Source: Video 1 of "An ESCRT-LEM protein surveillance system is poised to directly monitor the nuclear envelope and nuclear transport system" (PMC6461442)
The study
In budding yeast, the authors ask how the ESCRT protein Chm7 and the integral inner nuclear membrane protein Heh1 take part in monitoring the nuclear envelope.

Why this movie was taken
It belongs to an assay designed to look separately at Chm7 recruitment to the nuclear envelope and at what happens after it. Chm7-GFP (green) is made only once galactose is added. Heh2, another inner nuclear membrane protein, is fused to a GFP-binding nanobody (GBP) and mCherry (red), so it can bind Chm7-GFP. Top row: wildtype; bottom row: HEH1 knockout (heh1Δ). Columns: Heh2-GBP-mCherry, Chm7-GFP, merge. Live cells in a microfluidic chamber, deconvolved fluorescence, one time point every 10 min; the printed clock gives time since galactose addition, 0 to 90 min. The file repeats frames, and images were resized with pixel interpolation. Scale bar 2 µm.

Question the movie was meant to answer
After Chm7-GFP expression is switched on, where do the green and red signals lie over time, does their distribution change, and is it the same or different in cells with and without Heh1?

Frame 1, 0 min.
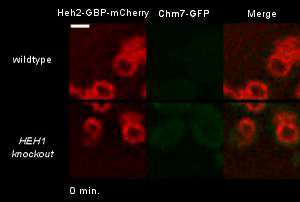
The budding yeast nucleus is enclosed by a double membrane that stays intact even through mitosis, so the cell needs a way to detect and seal breaches. From other work, Chm7, an ESCRT protein, is kept mostly in the cytoplasm by nuclear export, while Heh1 sits in the inner nuclear membrane. A breach is thought to let them meet, and Chm7 then helps assemble membrane-remodelling ESCRT-III polymers. This experiment gives Chm7 a substitute anchor: the nanobody on Heh2 should capture Chm7-GFP at the envelope with or without Heh1. It can therefore test whether tethering alone is enough to reorganise Chm7, and the membrane protein holding it, or whether Heh1 is also needed.

At galactose addition, the anchor is in place but its target has not accumulated. Heh2-GBP-mCherry outlines the nuclei as largely continuous rims in both genotypes, so losing Heh1 does not visibly prevent Heh2 from reaching the envelope. The diffuse mCherry beside some nuclei is probably vacuolar, perhaps from protein turnover. Chm7-GFP shows no rim or focus, only a faint cell-wide haze, slightly stronger in heh1Δ, that could be autofluorescence or leaky expression. Heh2's even spread is thus the baseline before Chm7 arrives.

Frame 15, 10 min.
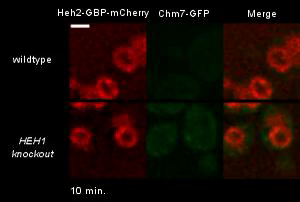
Ten minutes after galactose addition, the cells are probably still in the lag before detectable Chm7-GFP builds up. They must activate the GAL promoter, make and translate the mRNA, and then let GFP mature into its fluorescent form. The first molecules could therefore already be bound to the nanobody yet remain invisible.

Heh2-GBP-mCherry still surrounds the nuclei as largely continuous rims in both genotypes, with only modest unevenness, so Heh2 has not visibly reorganised. The GFP channel still lacks a nuclear rim or a convincing envelope focus. The heh1Δ cells are more clearly outlined by their haze, but this is too weak to separate early Chm7-GFP from autofluorescence or a focus change as the cells shift. A faint speck in one heh1Δ cell lies outside its Heh2 rim, so it does not indicate capture at the envelope. The genotypes cannot yet be compared for Chm7 recruitment.

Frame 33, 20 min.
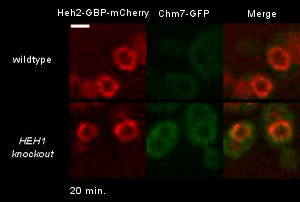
Both genotypes have now begun to accumulate Chm7-GFP, and the first of it is probably reaching the Heh2 anchor. The cell-wide GFP signal has risen above the earlier haze, most clearly in heh1Δ, as expected for new protein made in the cytoplasm. Within it, faint rings coincide with the Heh2 rims: mixed-signal rims in both heh1Δ nuclei, and weaker hints in the wildtype cells. Heh1 is therefore apparently not needed for this initial capture, as the nanobody design predicts. From other work, both Heh2 ends face the nucleoplasm, so captured Chm7 has probably passed through nuclear pores and been held before export. Cytoplasm crowding around a dimmer nucleus could contribute to these rings.

Heh2 remains spread around the envelope, and neither genotype shows a persistent Chm7 focus; early binding has not visibly clustered either protein. The brighter heh1Δ cells may simply have induced sooner or more strongly, so their brightness does not show better recruitment.

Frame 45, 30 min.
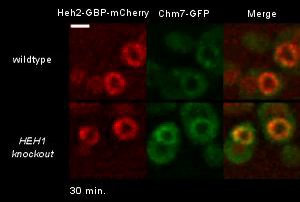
Chm7-GFP is now being captured at the nuclear envelope in both genotypes, while synthesis keeps supplying a cytoplasmic pool. In heh1Δ, its rims follow the Heh2 rims and stand out above the surrounding cytoplasm, which weakens the earlier alternative of cytoplasm simply crowding around a dimmer nucleus. The wildtype rims are fainter but now recognisable around both nuclei. This strengthens the view that the nanobody can hold Chm7 without Heh1; the brighter heh1Δ signal still tracks higher overall expression in these cells.

One patch hints at what may follow capture. On the upper wildtype nucleus, Chm7 is about 1.7 times the rim's median at one small site, beside a modest Heh2 maximum. It could be the first Chm7 molecules joining one another, but the signal is weak and Heh2 still encircles the nucleus. One heh1Δ nucleus has more Heh2 and Chm7 on one side, but a single time point cannot distinguish early clustering from a tilted or shifted nucleus. Below that nucleus, a round compartment excludes Chm7-GFP but contains diffuse mCherry, supporting the earlier vacuole interpretation. Recruitment is therefore under way, with no convincing reorganisation after it.

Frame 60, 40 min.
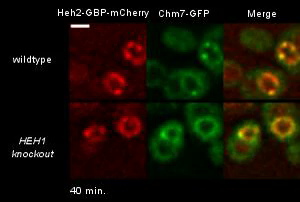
In wildtype, captured Chm7 has begun to gather into discrete envelope foci, and it appears to be drawing its anchor along. The upper nucleus has at least two Chm7-GFP foci and the lower has one. Heh2 is enriched at these sites, and the upper nucleus's formerly continuous Heh2 rim is now patchy. One nanobody binds one GFP, so tethering alone should copy Heh2's even spread. Co-clustering suggests that Chm7 molecules are joining one another, probably polymerising, and pulling bound Heh2 together.

In heh1Δ, one nucleus has gained Chm7 yet keeps smooth, continuous rims of both proteins. Since Chm7-GFP is at least as abundant there, scarcity does not readily explain the lack of foci; Heh1 may instead help activate Chm7 assembly after recruitment. The other heh1Δ nucleus argues against a simple all-or-none rule. Its one-sided enrichment has sharpened into a shared site where Chm7 reaches about 1.8 times, and Heh2 about 2.3 times, the rim's median, as concentrated as the wildtype foci. Clustering without Heh1 therefore remains possible, as does a tilted or folded envelope. With two nuclei per genotype, the genotypes cannot yet be separated.

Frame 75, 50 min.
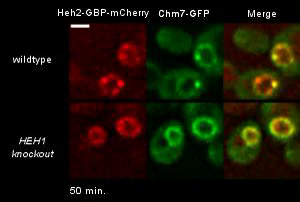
In wildtype, Chm7 continues to concentrate at a few envelope sites while more of it loads onto the rim. The lower nucleus now carries one intense Chm7-GFP focus, about three times the rim's median, coinciding with an Heh2 spot, and its Heh2 rim has become patchy. This focus sits roughly 60° around the envelope from the one at 40 min, so the nucleus may have turned, the focus may have moved, or a new one may have formed. The upper nucleus has one dominant Chm7 focus on an otherwise continuous Chm7 rim, but its Heh2 remains patchy: one patch lies at the Chm7 focus, and a second, brighter one has only modest Chm7. Both patches lie close to where shared foci stood at 40 min, so Heh2 may stay gathered there while Chm7 varies. Chm7 assembly therefore does not simply account for all Heh2 clustering, as Heh2 patches with little Chm7 on the lower nucleus also show.

In heh1Δ, both nuclei hold strong Chm7 along largely continuous Heh2 rims. The sharp shared site seen on one of them at 40 min has gone; it was either a transient cluster or a change of nuclear orientation. Abundant anchored Chm7 without persistent foci strengthens the idea that Heh1 promotes or stabilises assembly after recruitment, perhaps by activating Chm7.

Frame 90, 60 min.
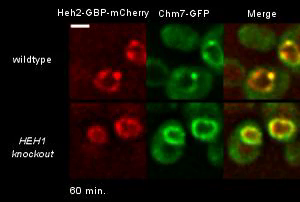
In wildtype, Chm7 assemblies persist, suggesting stable clusters rather than chance collisions of anchored molecules. The lower nucleus still carries one intense Chm7-GFP focus with an Heh2 spot, and its other main Heh2 patch remains with only modest Chm7. Chm7 is richer relative to Heh2 in the focus than in that patch, as expected if more Chm7 joins the nanobody-held molecules there, through self-assembly or through Heh1. Uneven nanobody occupancy could also contribute. The upper nucleus now has strong Chm7 at both of its Heh2-enriched sites, which lie close to its two Heh2 patches at 50 min. Chm7 has probably strengthened at an existing Heh2 site, although a slightly different section could contribute.

In heh1Δ, Chm7 continues to load, and its rims are thick, bright and closed. The right nucleus is not wholly even: one side is richer in both proteins, with Chm7 about 1.4 times and Heh2 about 1.7 times the rim's median. That is broad rather than a compact focus, but it shows that one-sided enrichment recurs without Heh1. The left nucleus's Heh2 signal looks more filled-in, perhaps from a slightly different optical section, so it is not evidence of clustering. Greater Chm7 loading still fails to reproduce the intense wildtype focus, which supports a role for Heh1 after recruitment.

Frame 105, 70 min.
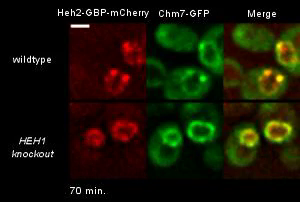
In wildtype, Heh2 is condensing further into Chm7-containing sites. The lower nucleus keeps its intense Chm7-GFP focus and now has a second compact Heh2 focus, roughly where a weaker patch lay at 60 min, while the rest of its Heh2 rim looks thinner and dimmer. That is what redistribution from rim to clusters would look like, although a shifted optical section could contribute. The second focus is Heh2-rich with only modest Chm7, so the clusters differ in composition. It may be a younger assembly still recruiting Chm7, or Heh2 may gather partly by another route. The upper nucleus has one clear shared focus, plus Heh2 patches with little matching Chm7.

In heh1Δ, both nuclei keep closed Chm7 rims with mild unevenness but no comparable focus. The left rim is somewhat dimmer than before, so visible loading is no longer rising there. The pattern still separates capture, which proceeds without Heh1, from focal assembly, which probably needs it.

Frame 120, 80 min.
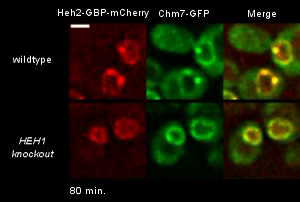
In wildtype, the sites that last are the ones containing Chm7, as expected if Chm7 assembly stabilises the Heh2 clusters. The lower nucleus keeps its intense shared focus, and its second, Heh2-rich site now carries a clearer Chm7-GFP patch. This modestly favours my earlier suggestion of a younger assembly still recruiting Chm7, though the site remains more Heh2-rich than its neighbour. In the upper nucleus, one compact focus of both proteins stands out from the rim, while the Heh2 patches with little Chm7 have largely evened out. Those were probably transient unevenness or a section grazing the envelope. Chm7 still lines the rest of that rim, so only part of the captured pool is in the focus.

In heh1Δ, the left nucleus keeps a closed rim of both proteins. Chm7 is up to about 1.4 times the rim's median on the side where the nucleus meets the cytoplasm around the vacuole, but Heh2 rises only slightly there. The right Chm7 rim is dimmer and its Heh2 more filled-in, probably a shifted optical section, though real Chm7 loss is possible. Neither nucleus has formed a focus like the lower wildtype one, where both proteins exceed twice the rim's median, so Heh1 still appears to matter after capture.

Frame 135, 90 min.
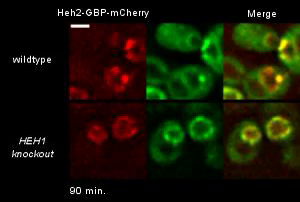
In wildtype, the most durable Chm7 assembly persists. The lower nucleus keeps its intense focus of Chm7-GFP and Heh2, present since 50 min. Its second site has lost the clear Chm7 patch and some Heh2, which weakens my suggestion of a younger assembly steadily recruiting Chm7. Chm7 may bind there transiently, or the site may be leaving the plane. The upper nucleus again has two shared sites, about 1.4 µm apart, joined along one side as a crescent; this resembles its pair at 60 min, so the second may have been out of plane or dispersed between. In the neighbouring cell, a round compartment excludes Chm7-GFP and has faint mCherry on one side. It is probably a nucleus entering the section, though a vacuole is possible.

In heh1Δ, both nuclei keep closed rims, but their Chm7 has fallen: the right rim is at about three-quarters of its 70 min level and the left at about two-thirds of its 60 min level. Heh2 has also dimmed on the right, so release, bleaching or focus could contribute. Each rim has Chm7 patches up to about 1.6 times its median with only slight Heh2 enrichment, while a small Heh2 spot on the right has only a weak Chm7 counterpart. Anchor and Chm7 are not gathering together as in wildtype.

Overall, Heh2-bound nanobody captures Chm7 without Heh1, but lasting co-clustering appears only with Heh1. This suggests that Heh1 promotes Chm7 assembly after recruitment, though few nuclei are shown.

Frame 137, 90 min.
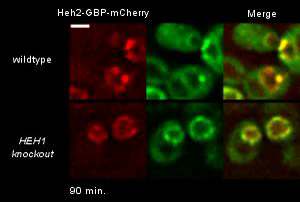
The system shows no further change: this frame repeats the 90 min time point, so the persistence of the wildtype focus here is not new evidence that the Chm7 assembly is stable.

The repeat does allow a look at a third wildtype nucleus, cut off at the edge of the field. Its visible arc is uneven: Chm7-GFP and Heh2 rise together in two broad patches, and both are clearly dimmer between them. This envelope may therefore also be gathering captured Chm7 with its anchor, but neither patch is as compact as the lower nucleus's focus, and much of the rim is hidden. Wildtype clusters thus seem to vary in size and tightness. The contrast with heh1Δ, where Chm7 stays in closed rims and its late patches have little matching Heh2, still favours a role for Heh1 after capture. Whether Heh1 activates Chm7 directly, and whether these clusters contain ESCRT-III polymers, cannot be read from these two markers.

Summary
Yeast normally keep Chm7 in the cytoplasm by nuclear export (known from other work). Here, nanobody-bearing Heh2 gives newly made Chm7-GFP an anchor at the inner nuclear membrane. At 0–10 min Heh2 forms largely continuous rims in both genotypes, with no Chm7 at the envelope. Chm7 accumulates by 20 min and recognisably lines the nuclei of both by 30 min, so capture does not need Heh1.

The genotypes then diverge. In wildtype, Chm7 and Heh2 co-cluster from 40 min, with a faint hint at 30. The lower nucleus keeps an intense shared focus from 50 to 90 min; the upper has one or two shared sites whose Chm7 varies. In heh1Δ, one nucleus has a shared site at 40 min as concentrated as the wildtype foci, but it is gone by 50. Afterwards both proteins stay mostly in closed, mildly uneven rims, despite stronger Chm7 loading than wildtype at 50–60 min. Rim Chm7 then falls in heh1Δ by 90 min.

Tethering alone should copy Heh2's even spread, so wildtype clustering suggests that Chm7 molecules join one another, probably by polymerising, and gather bound Heh2. Heh1 probably promotes or stabilises this step. It has also been proposed as necessary for focal Chm7 at the envelope when pore assembly is inhibited (PMC7529410).

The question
Both signals meet at the nuclear rim in both genotypes (30 min), but their later distribution differs. In wildtype, Heh2 changes from an even rim to patches and foci shared with Chm7 (40–90 min, clearest at 50 and 80), while some Chm7 remains along the rim. In heh1Δ, both proteins remain largely spread around the envelope (50–90 min), without lasting shared foci.

The movie answers the localisation question clearly for these cells, but only partly for the genotypes in general. It follows two main nuclei per genotype in single sections. A third, cropped wildtype nucleus shows two broad shared patches. The transient heh1Δ site leaves open whether Heh1 is needed to form clusters or only to keep them. The movie does not show how Heh1 acts.

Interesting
1. Wildtype clusters differ in composition. In the lower nucleus, one site is rich in Chm7, while another is Heh2-rich with variable Chm7 (70–90 min). Heh2 may also gather by another route, perhaps with nuclear pores, with which it associates in yeast (PMC9512039). Moderate confidence. Test: fast 3D imaging with a pore marker, and a nanobody that cannot bind GFP.

2. One focus persists for 40 min on the same side of its nucleus. It could be anchored at a specialised site, such as the spindle pole body or a membrane defect, or simply be a slow-moving polymer. Persistence is fairly certain; anchoring is a guess. Test: spindle pole and lumenal membrane markers, FRAP, and electron microscopy of the same cells.

3. Diffuse mCherry beside nuclei, strong at 0 min, largely fades by 50 min in both genotypes. If vacuolar, it may reflect Heh2 turnover that changes after galactose addition. Low confidence, since bleaching or nuclear movement could contribute. Test: a vacuole dye, protease or autophagy mutants, and controls without galactose.

